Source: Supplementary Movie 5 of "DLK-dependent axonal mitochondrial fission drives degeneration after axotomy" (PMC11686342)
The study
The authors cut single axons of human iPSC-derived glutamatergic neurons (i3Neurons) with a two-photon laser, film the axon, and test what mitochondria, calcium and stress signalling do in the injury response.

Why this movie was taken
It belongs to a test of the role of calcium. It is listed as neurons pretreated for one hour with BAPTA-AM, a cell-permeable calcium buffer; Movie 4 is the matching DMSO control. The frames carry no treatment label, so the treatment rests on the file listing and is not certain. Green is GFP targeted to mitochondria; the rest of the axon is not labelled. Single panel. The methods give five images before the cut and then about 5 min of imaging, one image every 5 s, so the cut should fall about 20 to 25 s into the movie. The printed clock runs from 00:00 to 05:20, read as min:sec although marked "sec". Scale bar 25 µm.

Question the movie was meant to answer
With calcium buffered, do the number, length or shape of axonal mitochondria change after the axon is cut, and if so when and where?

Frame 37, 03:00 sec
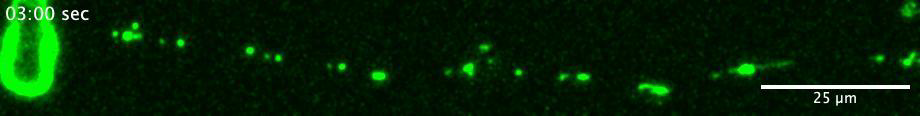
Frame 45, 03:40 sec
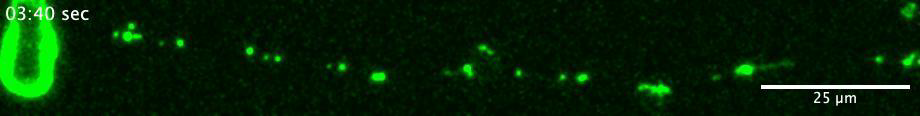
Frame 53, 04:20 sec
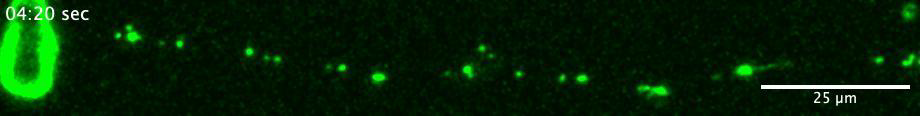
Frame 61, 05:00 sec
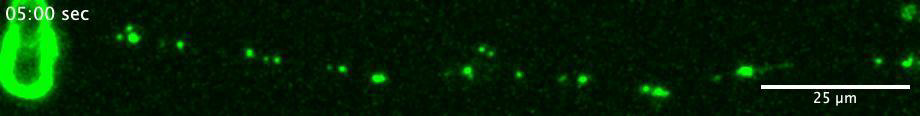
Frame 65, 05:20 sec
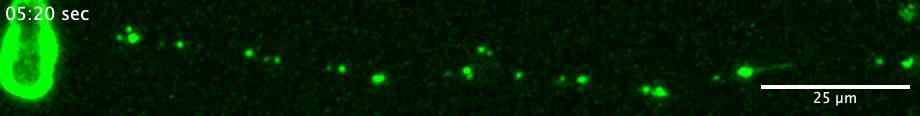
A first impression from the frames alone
Distant mitochondria round or lobe minutes after the cut, with the farther one changing first. Seen: both organelles are still elongated at 01:50. The 120 µm one loses its short arm and its body rounds from about 02:45. The 105 µm cluster becomes two-lobed only from about 04:30, and the oval at 59 µm shortens slowly and never becomes a dot. The order is therefore not simply distance from the cut. Established: mitochondrial shortening after axotomy can depend on calcium uptake by mitochondria. Inference: buffered calcium may arrive late and weakly, and each organelle may respond at its own threshold. A second source, such as local store release, could also explain the reversed order. Slow phototoxicity or focus drift must be excluded.

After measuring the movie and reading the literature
Distant mitochondria change late under calcium buffering
In one cut axon listed as loaded with a calcium buffer, three mitochondria more than 90 µm from the cut changed shape 2.5 to 4.5 minutes later, after the paper's own count ends, and the farther-before-nearer order is ordinary because axons without the buffer show it too.

The two distant changes are real, in one axon. The mitochondrion about 120 µm from the cut keeps its short arm for over two minutes, then loses it around 02:50-03:20 while its body shortens from about 3.1 to 2.3 µm. After registration the arm falls to 0.46 and then 0.22, while three neighbours and its own tail fall only to 0.72-0.84 and 0.57-0.69. Small dots do not widen, so bleaching and focus do not explain it. The long tail persists: rounding is partial. The 105 µm cluster opens a gap from 04:25 without turning, though this coincides with a small slide of the field.

The reversal is one exception in a series of seven half-times that otherwise rises with distance. It is not special to calcium buffering: Movie 1 has one such pair and Movie 4 has four. Bulky organelles may lag, which is inference. No second calcium source is needed.

Is calcium late? That could not be tested in this axon, which carries no calcium sensor, and there is no uncut control. In other axons, calcium is up along the whole field by the first frame with DMSO, but with BAPTA half-maximum reaches 62 µm at 60 s, 96 µm at 170 s and 123 µm at 195 s, as for diffusion. Three Movie 5 organelles beyond 90 µm changed at 155-260 s, later than all eight at similar distances in Movies 1 and 4 (15-125 s). A fourth, at 147 µm, did not change.

Three results count against a tight link. Shape change lies within 25 s of the calcium front for six of seven organelles at the half-maximum threshold, but for only one to four at other thresholds. Within 60 µm BAPTA gives no delay against Movie 4. And DMSO mitochondria at 89-142 µm need 85-125 s although calcium is already up, so lateness alone does not prove late calcium; a weaker signal acting slowly would do. I put slow calcium at about 50%.

The paper says BAPTA prevented fission. Fig. S1d shows this axon at 2 min and S1e counts particles to about 120 s, before these events; S1c already shows a slow average calcium rise. Calcium-dependent shortening after axotomy is known (PMC8209475). What remains is a small caution: in this axon distant mitochondria still changed shape, later than the paper counted. New case of a known kind.

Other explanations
1. Slow execution after an early signal, not late calcium: about 30%. For: in DMSO, calcium is up within one frame, yet mitochondria at 89-142 µm take 85-125 s in Movie 4; low-level calcium (above 1.15) reaches about 100 µm by 25-55 s under BAPTA; dim mito-GFP objects at 83-143 µm in Movie 5 brighten 1.3-1.8-fold within about a minute. A weaker calcium rise could simply act more slowly. Against: nothing decisive.
2. Store release or another distant source: about 7%. For: the farther organelle is first. Against: 5 such pairs without BAPTA; the Movie 3 rise extends from the cut with no separate far origin. Not tested in this axon.
3. Phototoxicity: about 8%. Against: 147 µm organelle keeps its length and timing follows distance. No uncut imaging control.
4. Focus, drift or bleaching: about 3% for the arm; about 10% for the cluster gap, which coincides with the field slide although the cluster axis does not turn.
5. Two overlapping mitochondria moving apart or together: possible for both objects; one matrix label cannot tell.

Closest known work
PMC11686342 (source, opened): nearest; same movie, says BAPTA prevents fission from particle number to about 120 s. Left as new: the shape change of three distant organelles at 155-260 s, and the distance-resolved calcium front in its own Movie 3.
PMC8209475 (opened, passages): cut axons, Drp1-dependent fragmentation needing the mitochondrial calcium uniporter (RU360), followed for 30 min in vitro and by distance in vivo; same calcium-to-shortening link; no BAPTA and no per-organelle timing in the passages read.
PMC9915495 (preprint, passages opened): same BAPTA statement as the source.
PMC9157283 (abstract only): sodium overload and mitochondrial calcium uptake change axonal mitochondria under oxidative stress; no cut.
PMC6798875 (abstract only): Miro1 and calcium-induced mitochondrial shape change; a lead, no axotomy.

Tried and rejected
Whole-object length for the long mitochondrion: rejected, the faint tail crosses the threshold and gives a false half-time at frame 8. Cluster length misses the gap (ratio 0.95), so valley depth was used. My first claim that shape change tracks the calcium front closely was cut back: it holds only at the half-maximum threshold (6 of 7) and fails at others (1-4 of 7). A claim that BAPTA delays mitochondria throughout was rejected: no delay within 60 µm. In-plane rotation of the cluster: not seen. Focus, bleaching, drift: tested. Mito-GFP brightening after the cut in Movie 5, absent in Movie 4: real in pixels but saturated and from one movie, so used only in favour of a rival. Movie 6 has 10-min steps, too coarse.

